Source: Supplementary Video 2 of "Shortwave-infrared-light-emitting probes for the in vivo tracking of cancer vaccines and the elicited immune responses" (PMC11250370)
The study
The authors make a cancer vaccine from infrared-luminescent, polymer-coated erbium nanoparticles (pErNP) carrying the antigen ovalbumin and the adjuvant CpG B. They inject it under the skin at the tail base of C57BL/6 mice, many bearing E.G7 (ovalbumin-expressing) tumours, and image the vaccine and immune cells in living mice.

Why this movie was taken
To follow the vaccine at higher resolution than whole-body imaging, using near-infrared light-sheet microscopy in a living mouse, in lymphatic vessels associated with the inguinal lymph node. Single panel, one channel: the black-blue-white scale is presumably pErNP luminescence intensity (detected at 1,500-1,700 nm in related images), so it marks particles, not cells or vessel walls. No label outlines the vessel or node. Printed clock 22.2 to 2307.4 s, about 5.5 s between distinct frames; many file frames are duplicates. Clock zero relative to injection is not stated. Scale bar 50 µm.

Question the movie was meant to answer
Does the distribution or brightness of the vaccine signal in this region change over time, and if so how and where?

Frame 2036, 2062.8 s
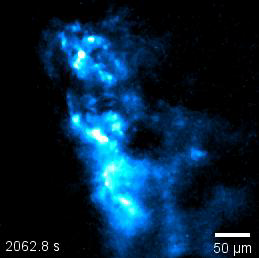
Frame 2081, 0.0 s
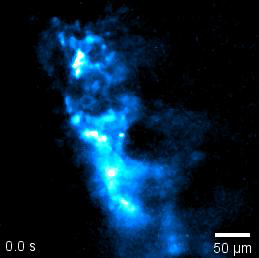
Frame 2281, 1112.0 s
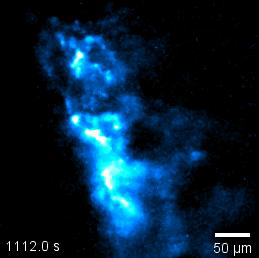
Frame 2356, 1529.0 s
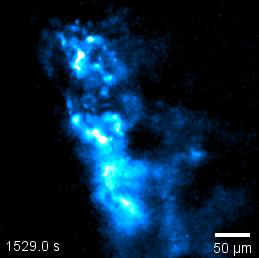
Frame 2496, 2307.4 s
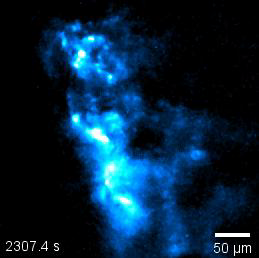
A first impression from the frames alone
Vaccine focus arrives, stays about 15 min, then a lobe leaves the other way along a strand. Seen: a focus about 5 µm across rests on the mesh rim (about 390-780 s), moves about 9 µm and joins the lower-edge deposit by about 1085 s. The joined deposit brightens, condenses and spreads sideways, showing two lobes by about 1668 s. From about 2000 s the lobe nearer the inner mesh extends, and by about 2140 s its brightest part lies about 10 µm away. The arrival comes from the rim and the departure goes inward, so this is not one drift direction. Neighbouring foci shift by about 1 µm or less. The notes treat merger and strand as separate events; together they make an arrive, dwell and depart sequence. Inference: a particle-bearing phagocyte could dock on a resident one and leave, particles could be handed over, or one cell could crawl along a septum. Net speeds of about 2 and 4 µm/min fit slow to ordinary leukocyte crawling. No cell is labelled.

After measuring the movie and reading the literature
A vaccine spot slides past a fixed deposit
In one event in one living mouse, a bright spot of vaccine about 5 µm across crept over or past a stationary vaccine deposit in about eight minutes, paused beside it, and then signal shifted onto a nearby strand; a crawling vaccine-laden cell is the likeliest cause, but no cell was labelled.

A small vaccine focus travels through this lymphatic mesh, but the sequence differs from the first description. This is 1 of 1 contact followed, in one mouse. The decisive tests of cause (z-stack, cell and vessel labels, dead animal) are not available.

The file repeats one 416-frame series six times, and all distinct frames could be recovered. Flash or jump frames were excluded. The focus rests on the mesh rim until about 780 s, then moves to a brighter deposit and meets it by about 1090 s. It does not stop there. With the pre-contact deposit subtracted, the leading extra signal continues across it and emerges on the far side by about 1567 s: 18 µm net at about 1.6 µm/min. Four templates agree, and one moving source fits better than three fixed sources of changing brightness at 21-22 of 23 times during the crossing. The deposit stays where it was. The apparent merger and two lobes are what a moving focus overlapping a fixed one would give. The real pause, about 7 min, is beside the deposit.

The departure is a real redistribution of about 10 µm, not a sliding spot. A strand visible from the start brightens within about 22 s while the lobe is still bright; the lobe then fades, with roughly matching loss and gain.

Several measurements count against a simple story. The lobe beside the deposit is brighter than the focus that came in, and keeps brightening. Neighbours do not brighten with it, so a whole-field change is unlikely, but local depth change, pick-up or a second body remain possible. The deposit was brightening before contact. Fixed sources fit as well at 1530-1630 s. Equally large changes occur elsewhere in the mesh, and 13 of 69 linked foci also shift by over 5 µm.

That the focus passes rather than stops is likely. That it is one slow vaccine-laden phagocyte, or part of one, is inference (about 50%). Transport inside one large cell, or curved strands moving through the sheet, remain open. Exchange between two cells is not needed.

The source says only that vaccine moves in lymphatic vessels; Figs 2 and 5 and Supplementary Fig. 9 do not show this event. Sorted node cells did carry particles. Stop-and-go crawling of labelled dendritic cells in lymphatic capillaries is the nearest known result; antigen hand-over in nodes is also known. What is new is one unlabelled example.

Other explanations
1. Particle-filled compartment or process moving inside one large resident phagocyte. About 22%. For: small focus, strand present from the start, ring and void shapes. Against: bent route of more than 18 µm is long for one cell, though not excluded. Untested: needs a membrane label.

2. Slow tissue or focus change moving curved strands through the sheet. About 18%. For: frame mean rises about 28 to 32, pattern correlation falls to about 0.8 and the mesh drifts about 2 µm; the strand dims and returns. Against: deposit and inner focus (65,96) hold position while the traveller moves 18 µm along a bend; neighbours do not brighten together. Untested: needs a z-stack.

3. Dock, exchange of particles, departure of a different body. About 7%. For: the lobe that leaves is brighter than the focus that arrived; fixed sources fit as well at 1530-1630 s. Against: no stationary docked phase at 21-22 of 23 times; deposit light does not fall below its pre-contact level.

4. Unrelated brightenings linked by eye or codec. About 3%. For: residuals of similar size occur elsewhere. Against: odd/even and template agreement.

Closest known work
Nearest: PMC6440485 (opened), labelled DCs in skin lymphatic capillaries, about 75% alternating arrest and patrolling. Same: slow stop-and-go motion in a lymphatic setting. Differs: cells and vessels labelled, no particle cargo. Left as new: only one unlabelled vaccine signal, near the inguinal node, passing a stationary vaccine deposit, pausing and moving on.

PMC8161367 (opened): review, 4-5 µm/min in skin, arrest and patrol in capillaries. Differs: faster, labelled.

PMC4574315 (opened): antigen-bearing macrophage network; B cells approach, extract antigen and leave. Differs: labelled, antigen starts on the network.

PMC6901335 (opened): particles passed from sinus macrophages to FDCs, and pulled off by B cells on the uropod. Differs: viral-like particles, direct transfer evidence, which is absent here.

PMC13111494 (opened): nanoparticle vaccines in inguinal node by IVIS, organ scale.

PMC11250370 (source, opened): movement stated, not analysed.

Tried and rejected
Two-Gaussian fitting: rejected; widths hit bounds and identities swapped in overlap. Whole-frame drift as cause: rejected. Coherent rotation round the dark hole: not seen. Fixed deposit as template artefact: rejected by four templates and the fixed-source comparison. Whole-field brightness or focus change as cause of the lobe's gain: not supported. First drift run was invalid (wrong axis), redone. A check failed part-way after printing brightness. A check returned nothing; redone on a crop. Static-feature controls in a check were weak (windows caught changing neighbours) and do not support the reading. Automatic linking may switch foci and shows only that other foci move too.

